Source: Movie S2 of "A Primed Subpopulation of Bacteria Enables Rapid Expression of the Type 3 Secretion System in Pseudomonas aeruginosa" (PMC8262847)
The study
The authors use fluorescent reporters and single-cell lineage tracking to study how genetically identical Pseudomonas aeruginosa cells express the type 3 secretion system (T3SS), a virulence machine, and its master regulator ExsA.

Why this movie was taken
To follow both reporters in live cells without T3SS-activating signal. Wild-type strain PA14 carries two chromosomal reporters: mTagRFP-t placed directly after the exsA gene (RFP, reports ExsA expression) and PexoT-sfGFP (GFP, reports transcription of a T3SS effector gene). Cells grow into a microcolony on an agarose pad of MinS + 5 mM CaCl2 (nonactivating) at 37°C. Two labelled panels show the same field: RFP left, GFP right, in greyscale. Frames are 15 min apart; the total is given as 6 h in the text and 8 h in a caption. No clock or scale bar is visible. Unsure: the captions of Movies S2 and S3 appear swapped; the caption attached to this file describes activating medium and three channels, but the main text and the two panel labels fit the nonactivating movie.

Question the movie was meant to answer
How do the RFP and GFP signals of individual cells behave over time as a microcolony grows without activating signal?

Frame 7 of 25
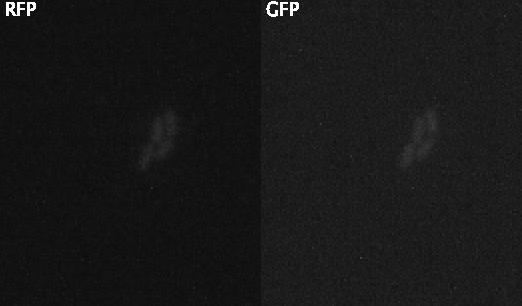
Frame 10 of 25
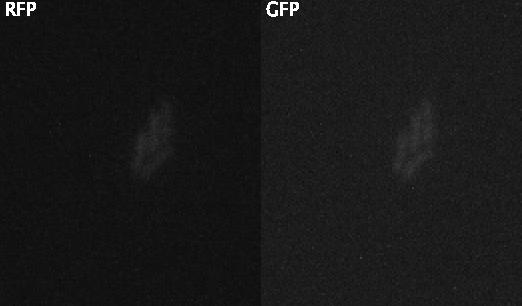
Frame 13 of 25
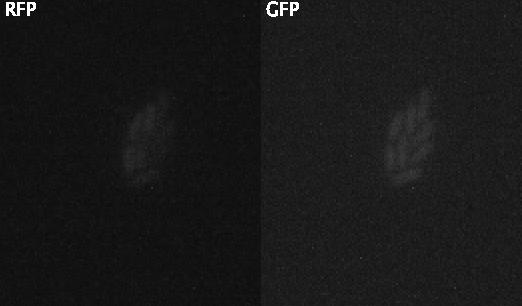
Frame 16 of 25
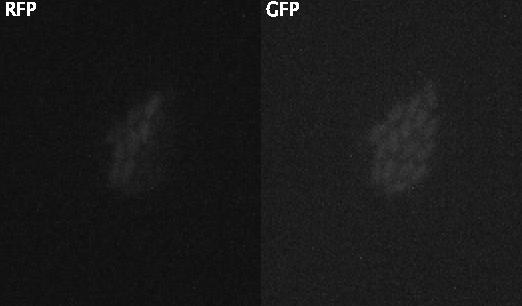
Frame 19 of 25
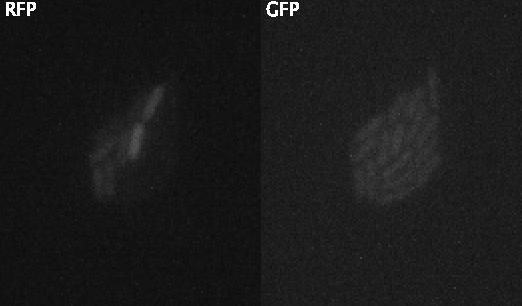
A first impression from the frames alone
The colony splits into an RFP-losing side and an RFP-keeping side, perhaps set at the founder division. Seen: the founder sisters match in RFP to about frame 7. Then one side fades toward background while the other holds its level, and GFP stays even across both. Known: growth dilutes a stable protein. Inference: one side has nearly stopped making mTagRFP-t and the other continues. If the sides are founder lineages, a choice made before the signals separated was remembered over several generations. Both the bright family and the weaker sheaf come from the retaining side, so early low expression may mark later switching potential.

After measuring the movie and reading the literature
Two sister bacteria found two different half-colonies
In one colony grown without activating signal, all four traced descendants of one of the first two sister bacteria faded in the marker for the virulence regulator ExsA, as if they had nearly stopped making it, while all four descendants of the other sister kept making it.

Pseudomonas aeruginosa cells use ExsA to turn on a costly secretion machine, and some make ExsA before any signal. The first reader saw one side of an unstimulated colony lose the ExsA reporter and guessed that the sides were founder families.

First, what could not be tested. There is no second nonactivating colony, no phase contrast in this movie and no exsA-null control, and tracing was by eye and not blind. The case is one colony.

Within it the observation holds. Each founder (L and U) gives four cells by frame 11. RFP matches to frame 8 apart from a placement error at frame 6; the L/U ratio is then 1.53 at frame 9 and 2.28 at frame 15. In 5 of 5 frames, 11-15, 4 of 4 L cells exceed 4 of 4 U cells. GFP also leans to L, by 1.07-1.29, and separates the families in 2 of those 5 frames, so part of the raw ratio may be position; after dividing by GFP, 1.93 remains at frame 15.

The totals suggest why. From frame 9 to 15, U's integrated RFP grows 0.14 doublings/h while its length grows 0.63. L's RFP grows 0.73 against length 0.80, though it lags L's GFP at 0.99. U behaves as if it had nearly stopped production and was diluting its protein. With the paper's 87-min maturation, a stop model places the change near frames 3-5, or earlier if autofluorescence is large. That is inference: early growth was not balanced, and a partial drop was not fitted. Whether the division itself caused the difference is unknown.

Other movies give related but different support. In movie 3's mixed colony, one founder's four cells read 17-20 and the other's four 6-8 at t12; part of the dim half later rises. Movie 1's mixed colony splits similarly by eye. Both are on activating pads, were displayed as mixed, and diverge by one half rising. The ON colony shows no clear split, and the OFF colony's one or two late bright cells do not follow founder halves. So inheritance after early sister divergence recurs in 2 of 2 mixed colonies; the fading does not have a repeat. The bright chain arises from one L granddaughter, which cannot show that low RFP predicts switching.

The source states that ON cells yield ON daughters and that a daughter and her progeny may switch after a division; Figs 2-4 show no sister comparison. The follow-up PMC13251382 explains priming by cAMP input to a bistable network. What is left as new is one family's inherited fading without signal: a new case of a known kind. The deciding test is sister tracking in many unstimulated colonies with phase contrast and an exsA-null control.

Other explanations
1. Lineage misassigned in the dense raft (about 10%). For: no phase contrast, U2 slides under L at frames 7-9, tracing was not blind. Against: 15-min steps against an ~85-min length doubling time.
2. Random variation between cells that happens to sort by founder (about 5%). A perfect 4/4 sort of 8 independent cells has chance 2/70 = 0.029; it occurs in this colony and in movie 3's mixed colony, but the published colonies were chosen for being heterogeneous.
3. Position, focus or illumination (about 4%). For: GFP L/U up to 1.29, all L above all U in GFP at frames 13 and 14. Against: the RFP ratio remains 1.93 after division by GFP at frame 15, and channels align within 0.4 px.
4. Photobleaching (about 3%). Against as cause of the difference: both halves get the same light. It could lower both totals and shift the timing estimate.
5. Glow from the bright chain makes L look retained (about 3%). Against: the split is present at frames 9-13 before the chain is strong, and in L2 cells.
6. Faster dilution of U (about 2%). Against: U grows no faster (0.63 against 0.80 doublings/h in length).
7. Unequal RFP handed to the sisters (about 2%). Against: equal at frames 3-5.

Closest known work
Nearest opened: PMC8262847 (source). Same strain, reporters and inherited ON state; switching in one daughter after a division is stated for activating pads. Left as new: in 1 nonactivating colony, the low, early ExsA signal divides by founder sister, and one family fades as if production nearly stopped.
PMC13251382 (2026 follow-up, opened at keyword passages): same reporters; cAMP input and noisy PexsA transcription into a bistable ExsA network set the primed fraction. No founder-sister analysis in passages seen.
PMC6173691 (opened at keyword passages): Salmonella SPI-1 ON and OFF lineages; other organism.
PMC7909444 (opened at keyword passages): Salmonella SPI-1 and flagella by time lapse, including switching to OFF; no founder halves in passages seen.
PMC12357884 (searched for lineage words, no match): single-cell c-di-GMP and T3SS.
Abstracts only: PMC3861689 (asymmetric partition of a phosphodiesterase in P. aeruginosa), PMC6615863 (heterogeneous surface sensing), PMC10359894 (lineage memory of mar expression).

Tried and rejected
Tested and set aside as main cause: uneven focus or illumination, bleaching, glow, faster dilution, unequal initial RFP. Dropped: frame-1 ROI values. Corrected: GFP ranges overlap in 3, not 4, of 5 frames; the large-autofluorescence stop estimates run from frame 0.6 to 2.7. Failed views of the movie 3 mixed colony were redone. Withdrawn: my earlier reading that founder-sister divergence is a common route to mixed colonies; 2 of 2 other mixed colonies fit, but they were chosen for display, are in activating medium and rise rather than fade, and the movie 3 OFF colony's late bright cells do not follow founder halves. Not upheld: that low early RFP predicts later switching (1 colony, 1 switching family out of 4 L granddaughters; the source finds mixed and OFF mothers alike).

